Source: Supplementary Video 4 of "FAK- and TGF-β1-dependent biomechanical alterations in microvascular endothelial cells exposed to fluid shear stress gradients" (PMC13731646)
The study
The authors use an impinging flow jet, which spreads medium radially outward and creates spatial gradients of shear stress, to ask how human microvascular endothelial monolayers move and exert forces.

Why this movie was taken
It is the traction force recording. Confluent HMEC-1 (human dermal microvascular endothelial cells) sit on a collagen-coated 3 kPa hydrogel containing fluorescent beads; bead displacements give the force maps. Top row: always static. Bottom row: static 0-5 h, flow (3 mL/min) 5-25 h, static again 25-35 h. Columns: phase contrast; gel (ECM) deformation (0-1 µm); traction stress (0-50 Pa), inset strain energy over time; monolayer stress σI (-60 to 60 Pa), inset its mean. Red shading in insets marks flow. One quarter of the field is shown, jet centre at the upper-left corner; arcs are 185 µm apart. One frame per 10 min; clock in hours; scale bar 300 µm. The opening card names HMEC-1; whether a second part with brain endothelial cells (hCMEC/D3) follows is unsure.

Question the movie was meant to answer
Do gel deformation, traction and monolayer stresses differ between static and flow-exposed monolayers, and how do they behave before, during and after flow?

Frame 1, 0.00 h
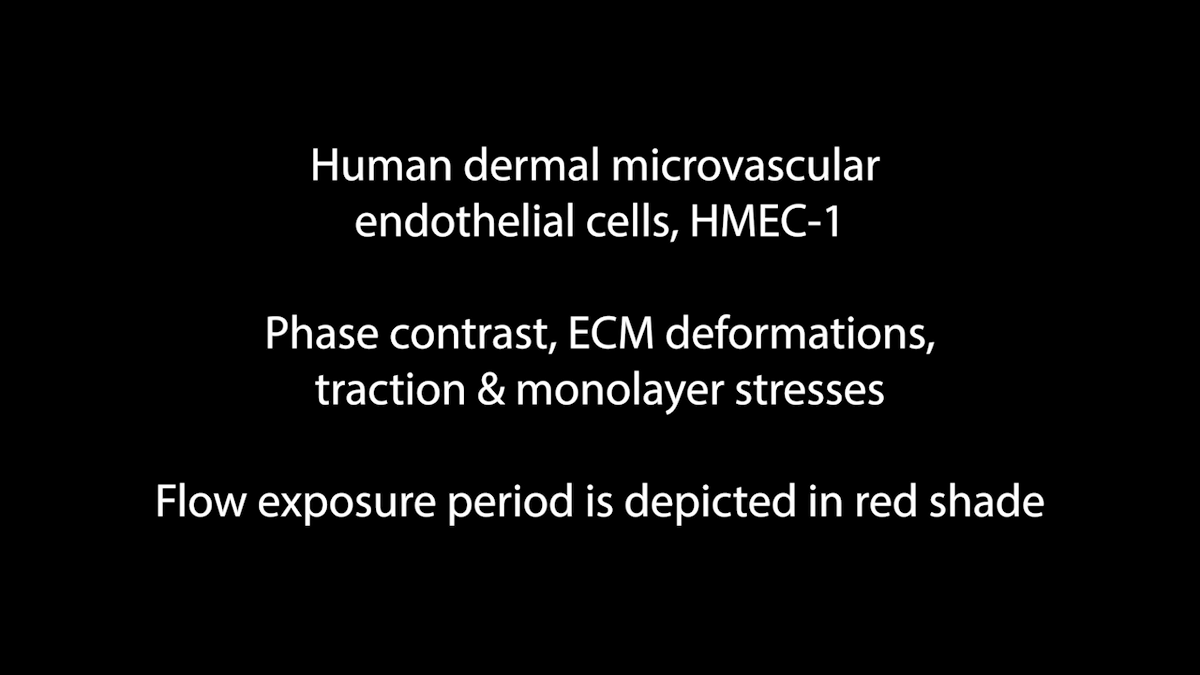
HMEC-1 cells, an immortalised line from human dermal microvessels, form a confluent sheet that mimics the inner lining of small vessels. Each cell grips the collagen-coated gel through integrin-based focal adhesions and pulls on it with actomyosin, while VE-cadherin junctions pass tension to its neighbours. Where a pull is not balanced across junctions, the soft 3 kPa gel takes it up and deforms, so traction reports force on the matrix, strain energy reports the total contractile work stored in it, and monolayer stress reports the tension or compression carried within the sheet.

In other work, endothelial cells sense shear through junctional complexes (PECAM-1, VE-cadherin, VEGFR2), ion channels and the glycocalyx, and respond through Rho GTPases that remodel actin and adhesions. Fluid shear is usually only a few pascals or less, well below the tens of pascals that cells exert as traction, so a large change in force would probably be the cells' active response rather than drag passed to the gel. The experiment asks whether 20 h of jet flow changes these forces, and whether any change outlasts the flow.

This opening card names the cells and measurements but shows no monolayer, so its starting state, including how well the two sheets match before flow, cannot yet be judged.

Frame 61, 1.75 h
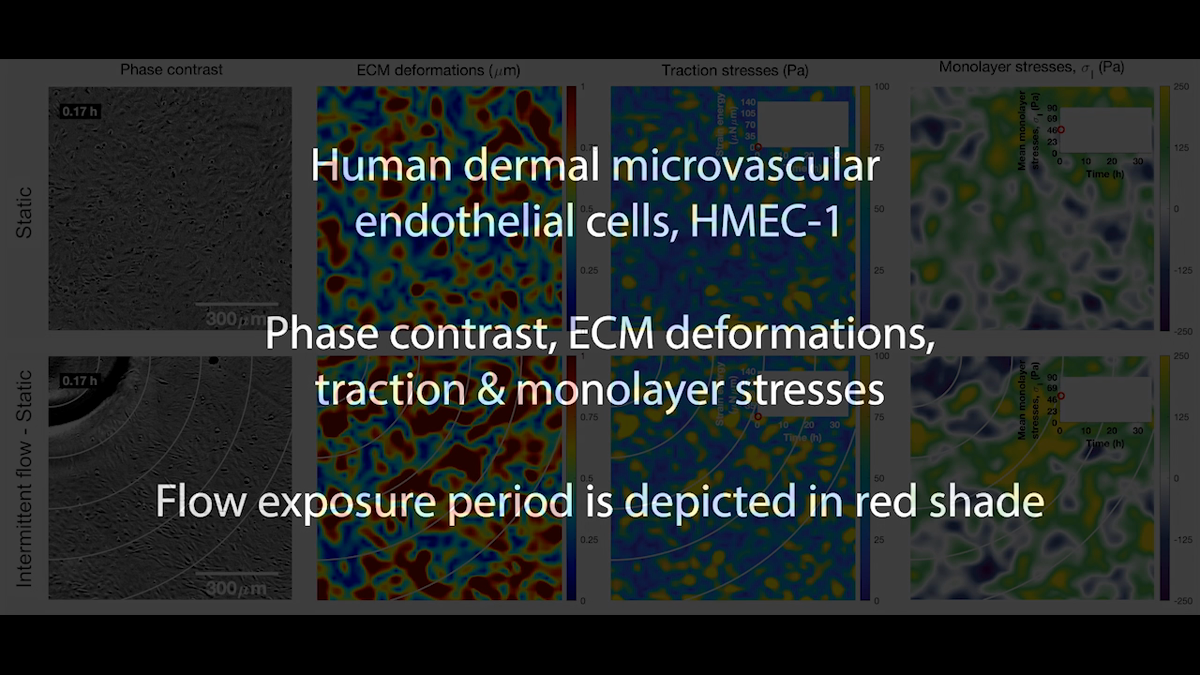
Both HMEC-1 sheets are already contracting against their matrix before any flow, at 0.17 h on the movie's clock. The gel under each deforms in patches up to about a micrometre, spanning roughly 50-150 µm, so probably a few neighbouring cells pull together. Traction is concentrated in small scattered spots, as expected where pulls are not balanced across junctions. Tense and compressed domains sit side by side, but the mean monolayer stress is positive in both (about 45 Pa in the static sheet and about 52 Pa in the other), so each sheet carries net tension. Many cells look elongated, without one shared direction.

The sheets do not match perfectly: the gel beneath the future flow sheet is more widely deformed and its tension is slightly higher, so later differences must be judged against each sheet's own baseline. The dark ring near the jet centre is probably the nozzle's shadow, not a gap in the cells.

For these cells traction is mapped up to 100 Pa and monolayer stress from -250 to 250 Pa. Nothing can yet be said about change over time.

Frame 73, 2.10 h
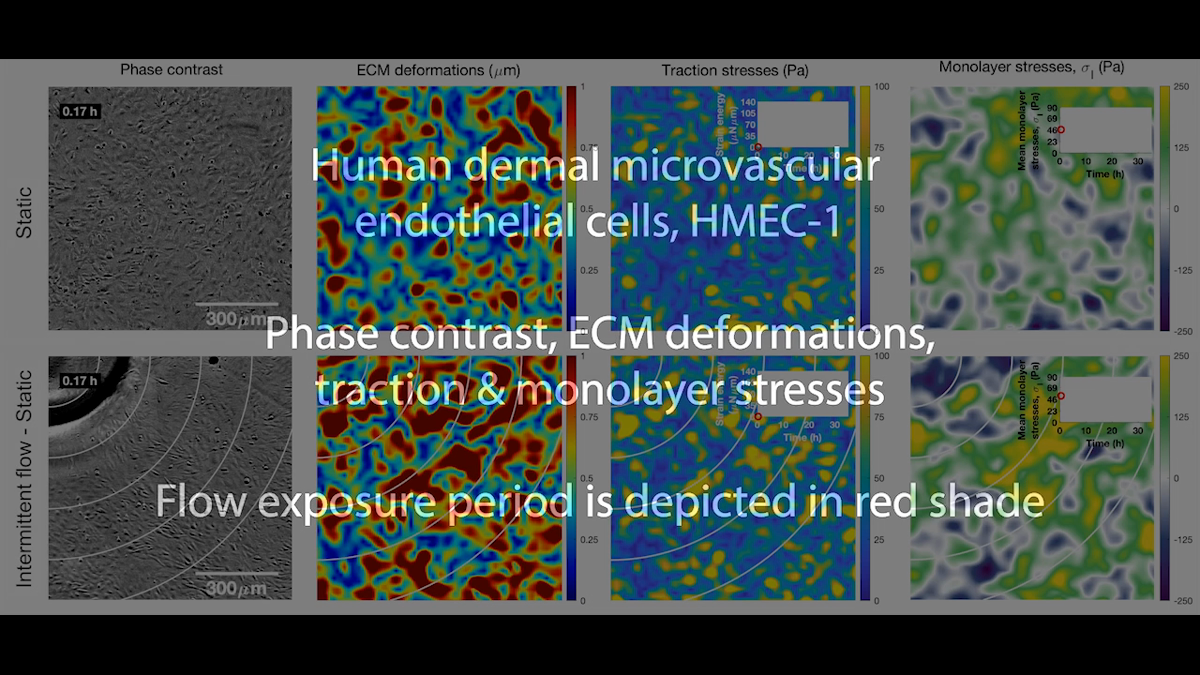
Neither HMEC-1 sheet changes over this interval. The movie's clock stays at 0.17 h and the same cells, deformed gel patches and traction spots remain in place, so the brightening is only the title fading and not a rise in force.

The clearer view refines the baseline. The future flow sheet starts slightly tenser than the static one, about 52 against 45 Pa, and deforms its gel more widely. The strain energy marker sits at zero in both sheets, but that cannot be a real reading: gel displaced by up to a micrometre under tractions of tens of pascals must store energy. It is probably a placeholder at the first time point, so the work these sheets do on the matrix cannot be judged from it. Both sheets being under net tension while traction stays patchy suggests that much of the cells' pull is balanced at cell-cell junctions, leaving local residues for the gel to bear.

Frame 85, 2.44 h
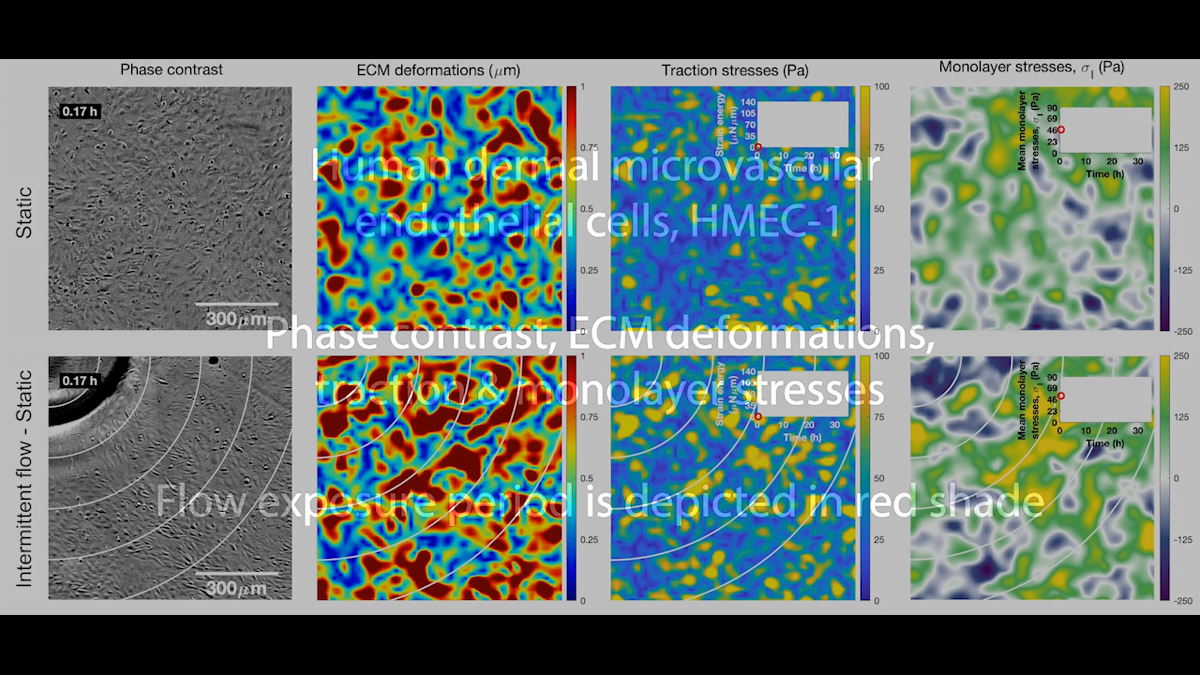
Neither HMEC-1 sheet changed over this interval: the movie's clock is still at 0.17 h, and the same cells, deformed gel patches and stress domains stay in place while the title fades. This is still one pre-flow time point, so it says nothing yet about how steady the forces are.

One baseline feature matters for later. The future flow sheet already carries a compressed domain near the jet centre and a broad tense region farther out, before any shear is applied. Such patches probably come from local differences in cell density and contractility, since the static sheet has compressed patches too. A radial pattern seen during flow should therefore count as a shear response only if it develops beyond this starting arrangement. The nozzle's shadow hides some of the cells there, so their shape cannot help explain the compression.

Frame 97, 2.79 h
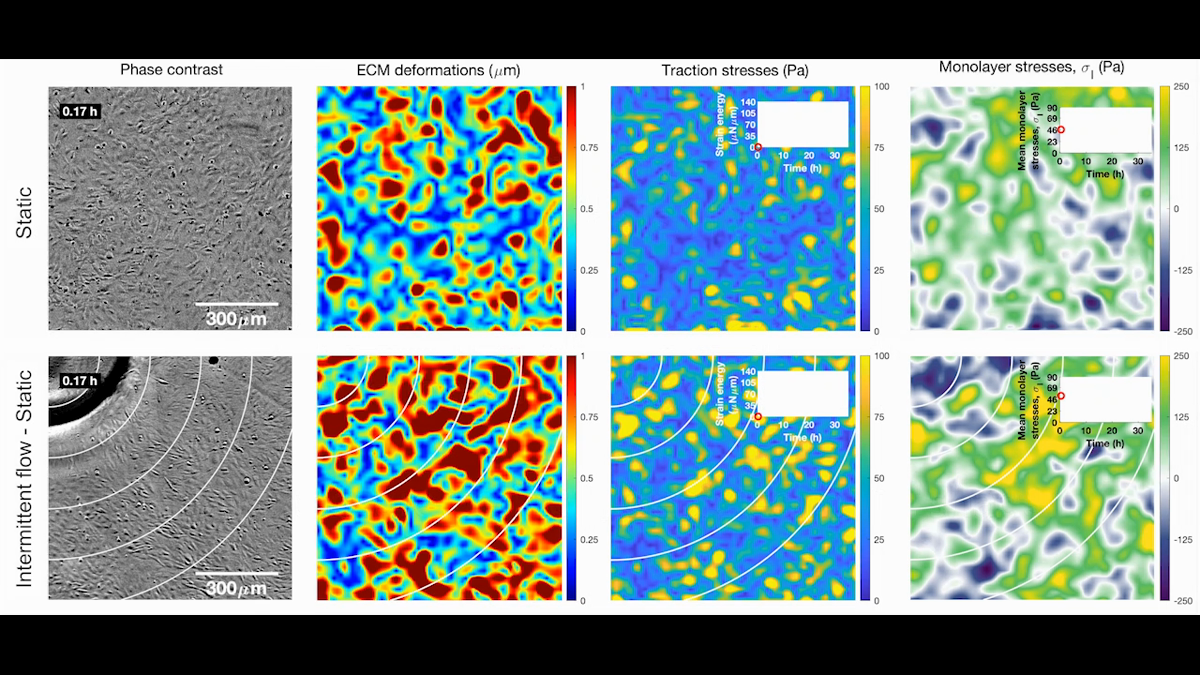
Neither HMEC-1 sheet changed. The movie's clock still reads 0.17 h, and the cells, gel deformation and stress domains stay in place as the title clears, so this remains a single pre-flow time point.

The unobscured view adds one point about the cells. In the sheet that will receive flow, many cells outside the nozzle's shadow are already elongated, and neighbours often lie roughly parallel, some of them pointing outward from the jet centre. Crowded, spindle-shaped endothelial cells tend to line up with their neighbours through contact alone, which probably explains these patches, since no shear has been applied. In other work, endothelial cells can reorient along or across flow depending on shear level and cell type. Alignment seen later should therefore count as a shear response only if it strengthens or turns from this starting order, as with the stress domains.

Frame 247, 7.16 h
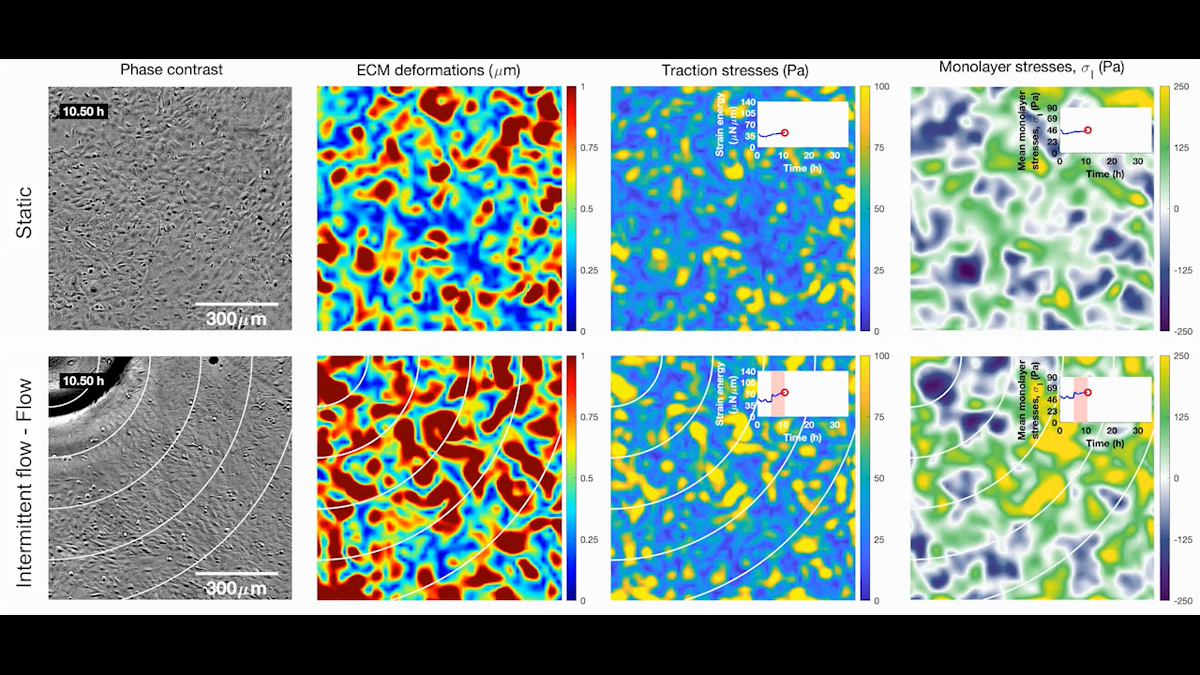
The flow-exposed HMEC-1 sheet pulls harder on its matrix as soon as the jet starts at 5 h. By 5.33 h the gel is more widely deformed than before, and within about 20 min strain energy steps from roughly 46 to 66 and mean sheet tension from about 49 to 60 Pa. Strain energy then creeps to about 74 by 10.50 h while tension holds just under 60 Pa; the static sheet drifts up only to about 44 on both measures.

A rise this fast suggests existing actomyosin being activated, probably through RhoA-ROCK and myosin phosphorylation, rather than new gene expression. Direct loading of the gel is an unlikely cause: in the study's cell-free control, mean gel displacement stays near 0.01 µm when the same jet is switched on, whereas here it rises by about 0.1 µm. Compressed patches near the jet and the tense region farther out were there before flow, so a radial stress response is not established. Cell alignment has not clearly changed.

The traces also show that both sheets relaxed a little in the first hour, from about 44 (static) and 55 (future flow), which is why the value just before flow is the fair baseline.

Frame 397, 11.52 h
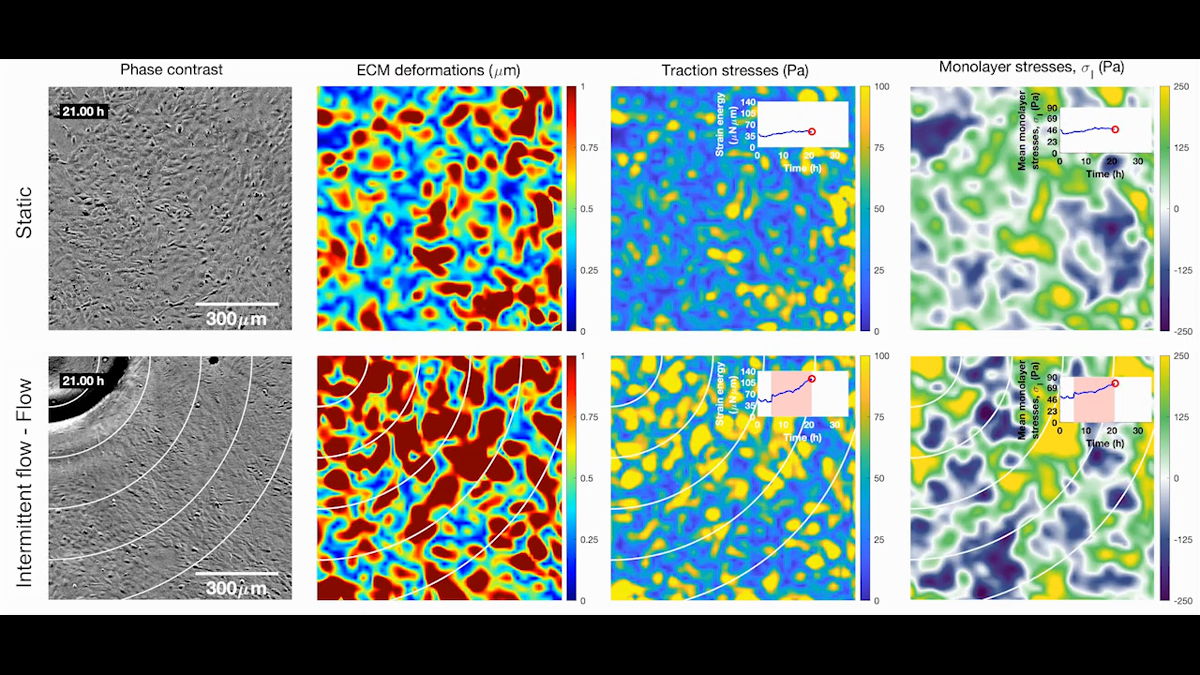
The flow-exposed HMEC-1 sheet keeps building contractile force under unchanging jet flow, so its response has a second, slower phase after the early step. From 10.50 to 21.00 h, strain energy climbs from about 74 to 116 and mean tension from about 60 to 77 Pa. Both are nearly flat until about 14 h and then rise steadily. The static sheet stays near 50 on both measures, so culture age alone does not explain the climb.

Steady drag or direct gel loading cannot easily produce this ramp. Over hours, the cells are probably reinforcing stress fibres and focal adhesions, perhaps with new gene expression, though changing cell density could contribute.

Force also becomes more uneven. Strong traction spots multiply and deformed patches merge. The compressed patch at the jet centre turns into a tense one at about 13-14 h, while compressed domains multiply farther out and break up the broad tense region; the same corner of the static sheet stays compressed. This could be a response to the jet, but it is one small patch beneath the nozzle at the edge of the stress map. The other domains form no clear rings, and no realignment of the cells is evident.

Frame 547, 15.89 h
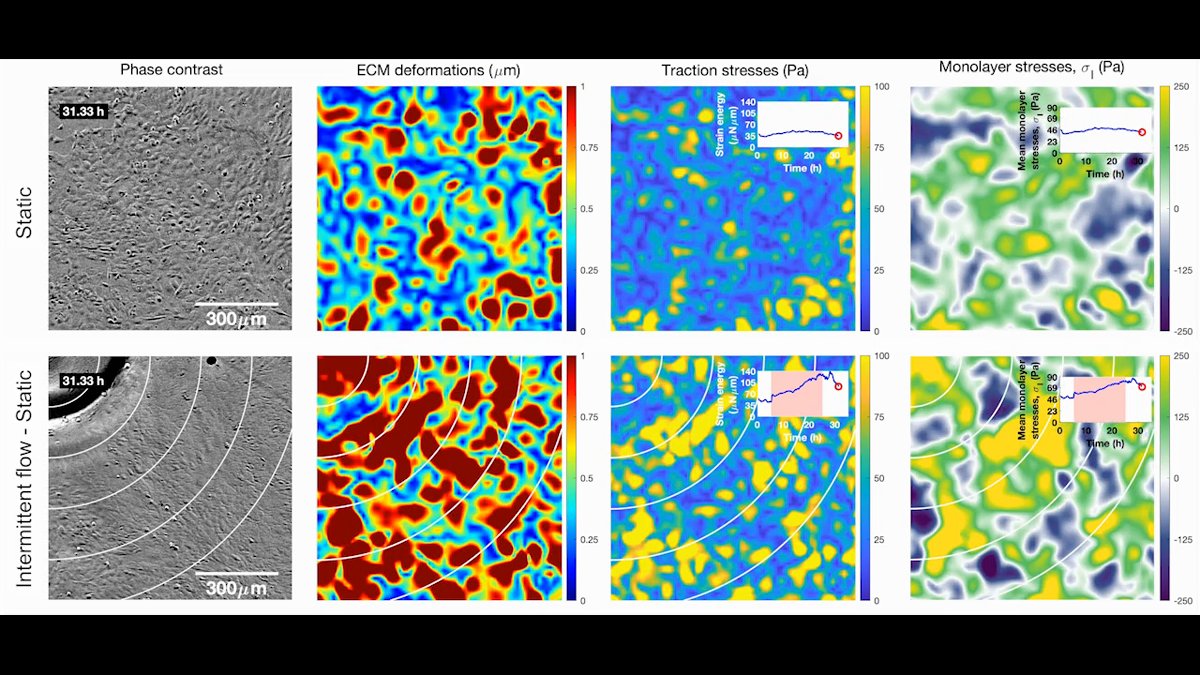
The flow-conditioned HMEC-1 sheet stays highly contractile for about three hours after the jet stops at 25 h, and even peaks then, before it relaxes. Strain energy reaches about 130 by 24-25 h, sags to about 116 by 27 h, then rebounds to about 140 near 28 h, the highest of the recording. It falls to roughly 93 by 31.33 h, while mean tension goes from the low 80s to about 88 and down to about 71 Pa. Both remain above pre-flow levels, as gaps reopen between deformed gel patches.

The lag and the rebound show that most of this force does not need ongoing drag. The cells probably keep their reinforced stress fibres and adhesions for a while, and the late burst hints that contraction is still being driven. What then lowers it is less clear, because the static sheet's strain energy also slips by about a third, from roughly 49 to 33. Shared ageing or medium depletion could therefore explain much of the fall so far, alongside loss of RhoA-driven myosin activity.

The patch at the jet centre stays tense after flow stops, so this local change outlasts the jet too. Elsewhere, tense and compressed domains keep rearranging without clear rings.

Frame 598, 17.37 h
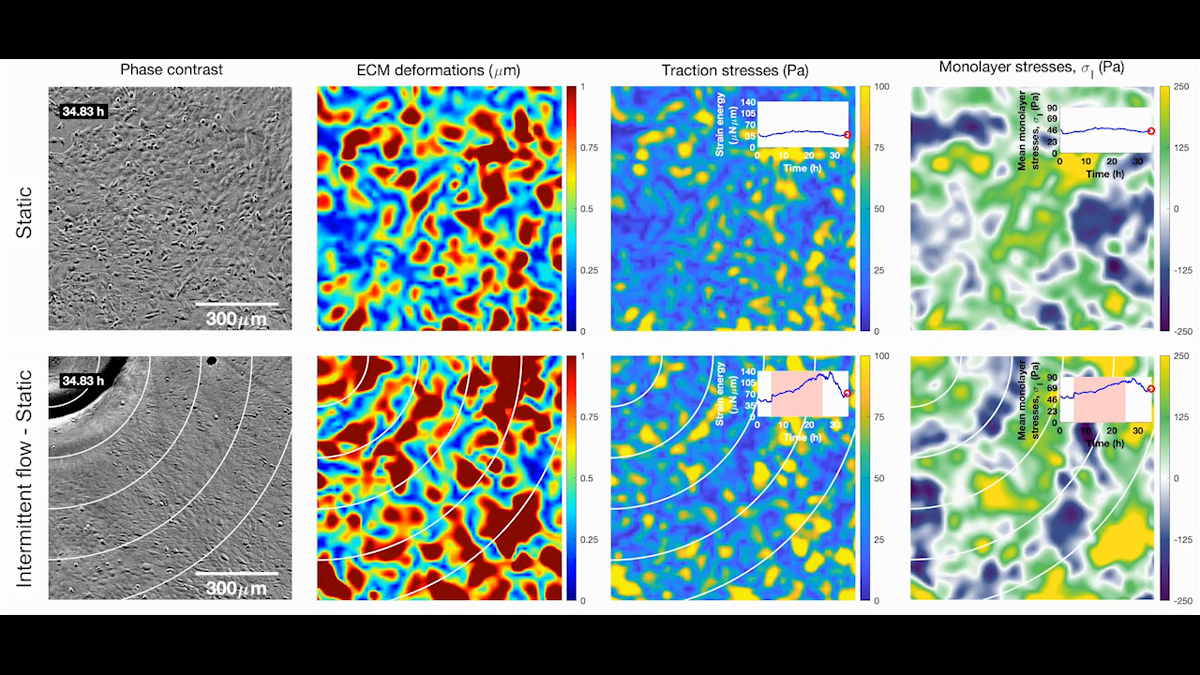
The flow-conditioned HMEC-1 sheet finishes most of its relaxation and then levels off. Strain energy falls from roughly 93 at 31.33 h to a low of about 58-60 near 33.5 h, then turns up to about 70. Mean tension dips to near 62 Pa and ends in the mid-60s. Just before flow these were about 46 and 49 Pa, so the response is largely reversible within 10 h, but roughly a quarter of the energy rise and a larger share of the tension rise remain. The static sheet does not fall with it, holding at about 33-40 in strain energy, so shared ageing explains little of this drop.

The plateau suggests myosin activity is settling toward its resting level, perhaps with some reinforced stress fibres and adhesions still in place. The late upturn is too small to call renewed activation.

Relaxation is not uniform. Merged gel patches break apart and strong traction spots thin out, yet far from the jet a deformed patch enlarges beside a growing tense domain. Local cell groups probably still redistribute force while the total declines.

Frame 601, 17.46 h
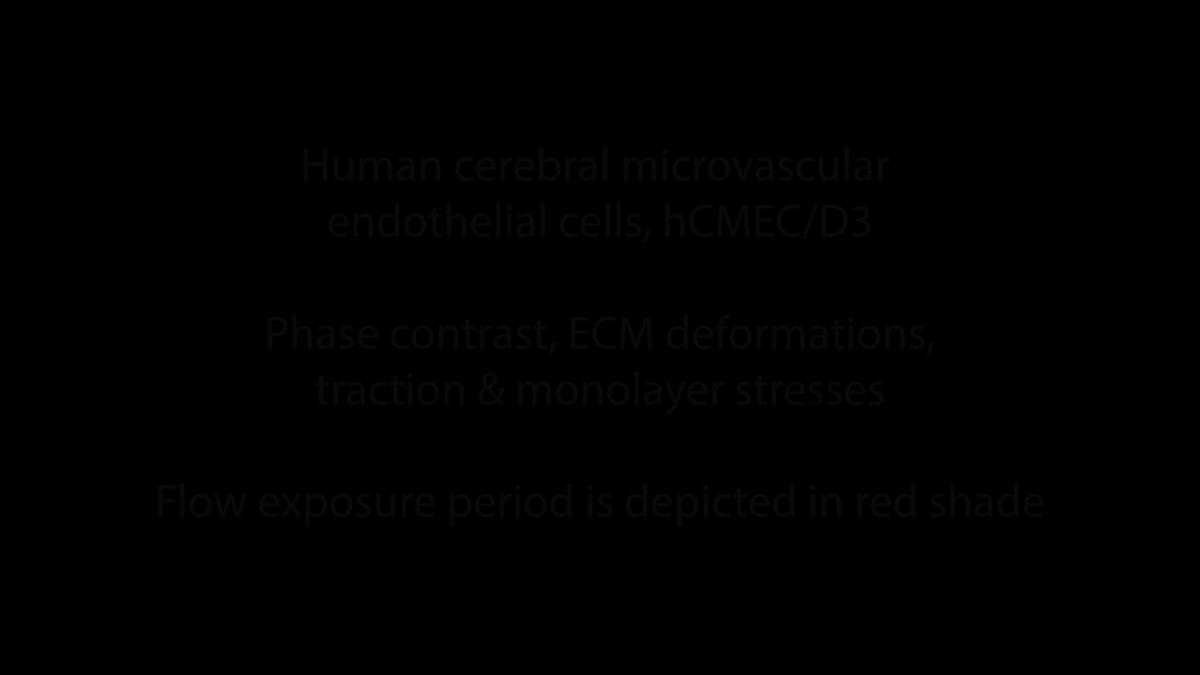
The HMEC-1 recording ends at 35.00 h with force essentially unchanged over its last 10 min. The flow-conditioned sheet stays above its pre-flow strain energy and tension, and the far tense domain is still there. Whether this residue would have faded with more rest is therefore left open.

The system now switches to hCMEC/D3, an immortalised line from human brain microvessels, which settles the doubt about a second part. In other work, brain endothelial cells form tighter barriers than dermal ones, with claudin-5, occludin and ZO-1 linking junctions to actin, although hCMEC/D3 keeps only part of that tightness. Stronger junctional coupling could let more of the pull balance between cells, so the sheet might respond to shear differently from HMEC-1.

No hCMEC/D3 cells are visible yet. The comparison should rest on each sheet's change from its own pre-flow level: a fast step, a slow climb and a delayed relaxation, or something else.

